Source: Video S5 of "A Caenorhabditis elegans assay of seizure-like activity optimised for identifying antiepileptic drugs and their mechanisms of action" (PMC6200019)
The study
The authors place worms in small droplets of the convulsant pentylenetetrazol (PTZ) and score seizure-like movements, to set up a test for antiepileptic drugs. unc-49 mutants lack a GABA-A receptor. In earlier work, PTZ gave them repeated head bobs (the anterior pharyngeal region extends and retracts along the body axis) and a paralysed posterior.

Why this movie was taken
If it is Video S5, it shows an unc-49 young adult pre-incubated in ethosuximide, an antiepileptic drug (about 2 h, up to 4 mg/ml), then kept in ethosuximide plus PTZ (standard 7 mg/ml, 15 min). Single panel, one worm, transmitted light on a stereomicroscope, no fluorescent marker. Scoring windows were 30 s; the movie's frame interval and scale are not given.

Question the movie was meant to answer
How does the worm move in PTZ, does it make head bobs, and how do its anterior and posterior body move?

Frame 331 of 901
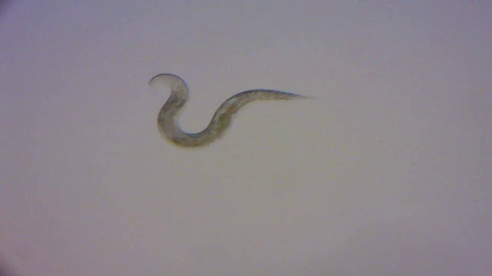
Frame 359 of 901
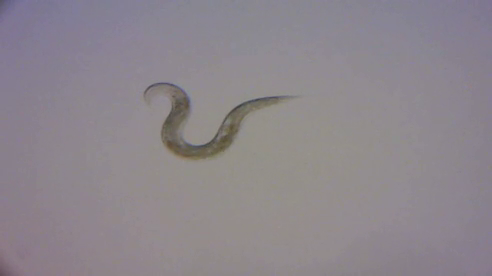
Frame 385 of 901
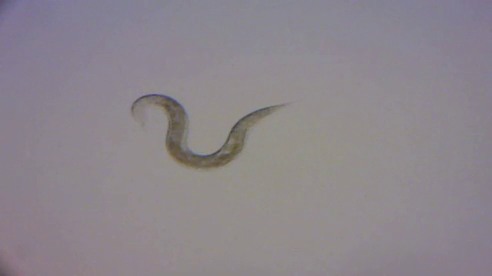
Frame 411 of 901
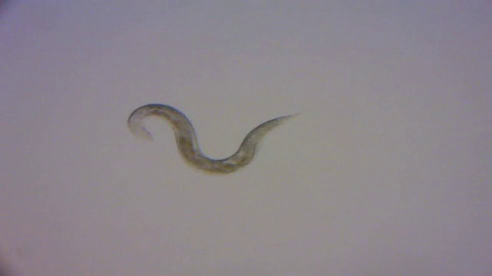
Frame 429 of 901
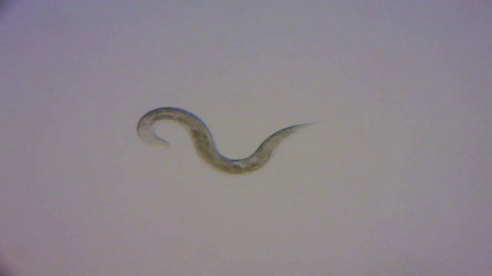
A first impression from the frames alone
A bend delayed at the neck then crosses the body much faster than the previous bend. Seen: the bend that fills the pharyngeal region at 331 reaches the neck by about 385, forms the anterior loop at 515-618, and dominates the posterior only by about 723-747. The next bend is held at the head during overlap and is a small hook at 681. It is in the anterior intestine by 747, the midbody by 797-823 and the posterior by 849-859. From the timings in the notes, neck to posterior takes roughly 300 frames for the first bend and roughly 105 for the second, although the second waited longest at the neck. Inference: conduction time is not a fixed property of this slow animal. Released posture, proprioceptive coupling or elastic unloading of the loop may speed the second wave. A side-dependent speed, or the near-stop at 592-618, could also explain it. The notes report the neck delay but not this apparent catch-up.

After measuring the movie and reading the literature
The whole worm sped up, unevenly
In one very slow worm, a body bend crossed from neck to tail in less than half the time of each of the two bends before it, probably mostly because wave speed rose along the whole body at that time, though it rose more at the front than at the back.

A worm swims by sending bends from head to tail. The first reader saw one bend take about three times as long to cross this slow animal as the next, although the next had waited at the neck while the head lay across the body. They proposed that release of the loop might speed the second bend.

What could not be tested comes first. There is one worm and one clear release. None of five other movies supplies another, frame times are unavailable, and muscle activity was not recorded. No cause is shown.

The timing difference is real. Traced midlines, with a body model during overlap, gave a curvature kymograph. From 20% to 80% of body length, three successive bends took about 370, 395 and 167 frames, stable to settings. The last was faster than both earlier ones, by 2.2-2.4 times. The first and last were on the same side, so side does not explain it. The neck hold is visible but its length is uncertain because the head is poorly resolved there.

Speed is not a property of each bend. The 'slow' bend itself ran at 2.3 thousandths of a body length per frame, fell to 1.0, and returned to 2.25 as the next set off. Front and back speeds rise and fall together: r=0.76, or 0.68 with a wide gap between regions, beyond phase-randomised controls (p=0.0008 and 0.0016), and they change in the same direction in 14 of 17 steps, 13 with the gap. Two coexisting fronts agree within 1.6-fold in 6 of 8 windows. An earlier acceleration, near frame 290, had no head-body contact. A shared tempo change is therefore the likeliest main part, at about 65%.

It is not the whole account. The two disagreeing windows include the critical one, where the fast bend ran at 4.50 and the one ahead at 2.25. After frame 670 coupling is weak (r=0.45, or 0.34 with the gap), and the gapped regions agree within 1.5-fold in only 7 of 18 bins. A common clock fits hardly better than one speed per bend; both together halve the residual. The extra anterior speed could be release-dependent or simply a front-faster gradient; one event cannot separate them.

Two other movies with usable speeds also vary in time, but coupling was not tested in them.

All six figures of the source paper count convulsions or thrashes only, and its text says only that movement became more coordinated with ethosuximide. Slow, stalling undulation in unc-49 mutants is published. This is a small new case of known behaviour, and it says nothing secure about drug or genotype.

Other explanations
1. Catch-up specific to bend B after release (elastic, proprioceptive or postural). For: B's front is twice A's at 680-760, right after release at about 669. Against as sole cause: A speeds up too, and 1 earlier speed-up (near 290) had no contact. Main cause about 20%; an added local part about 45%. Mechanism untested.
2. General front-faster-than-back gradient, larger when the worm is active. For: front mean exceeds back in most periods, 3.09 v 2.15 after 670; could explain B's extra speed without any release. Not separable from rival 1 with one event.
3. Side of bend. Against: 1 of 1 earlier same-side bend was slow (370 v 167 frames); C, opposite side, has a fast partial front (3.8, s 0.15-0.43; its head also touched the body). Under 5%.
4. Near-stop at 592-618 alone. Slow periods are longer (about 460-680) and occur earlier (about 50-230). Contributes only.
5. Uneven frame timing. Front/back activity ratio varies (0.217/0.067 v 0.170/0.187), against pure time scaling; timestamps unavailable. About 5%.
6. Tracking artefact. Times stable to settings. Under 3% for transit times; larger for the neck hold.

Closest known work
Nearest: PMC7986531 (opened in passages): unc-49 and other GABA mutants undulate slowly and show periods when posture does not change after touch, in curvature kymographs. Same: slow, stalling waves. Different: touch-evoked, no PTZ or ethosuximide, no front-versus-back speed of successive bends in the passages read.
PMC5030097 (opened in passages): self-overlapping coils as a body-wave phase plus a head-curvature pulse. Different: crawling, not this drug condition.
PMC3391229 (passages): head-generated wave with abrupt parameter changes. PMC8560089 (passages): frequency depends on load and proprioceptive thresholds. PMC7478975 (abstract only): episodic swimming.
Left as new: only the numbers for one worm, and one unexplained extra anterior speed-up after release.

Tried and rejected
- First body-model fit overshot (length 267); refitted with length held.
- Complete common clock: rejected.
- Overlap as a necessary trigger of any speed-up: rejected by the contact-free rise near 290.
- Side-dependent speed: rejected.
- Circular-shift test was too weak for such smooth series; replaced by phase-randomised surrogates, with a wider gap between regions to exclude smoothing leakage.
- Positive control: synthetic wave of 2.00 read as 2.01.
- mmc2 and mmc7 speeds discarded.

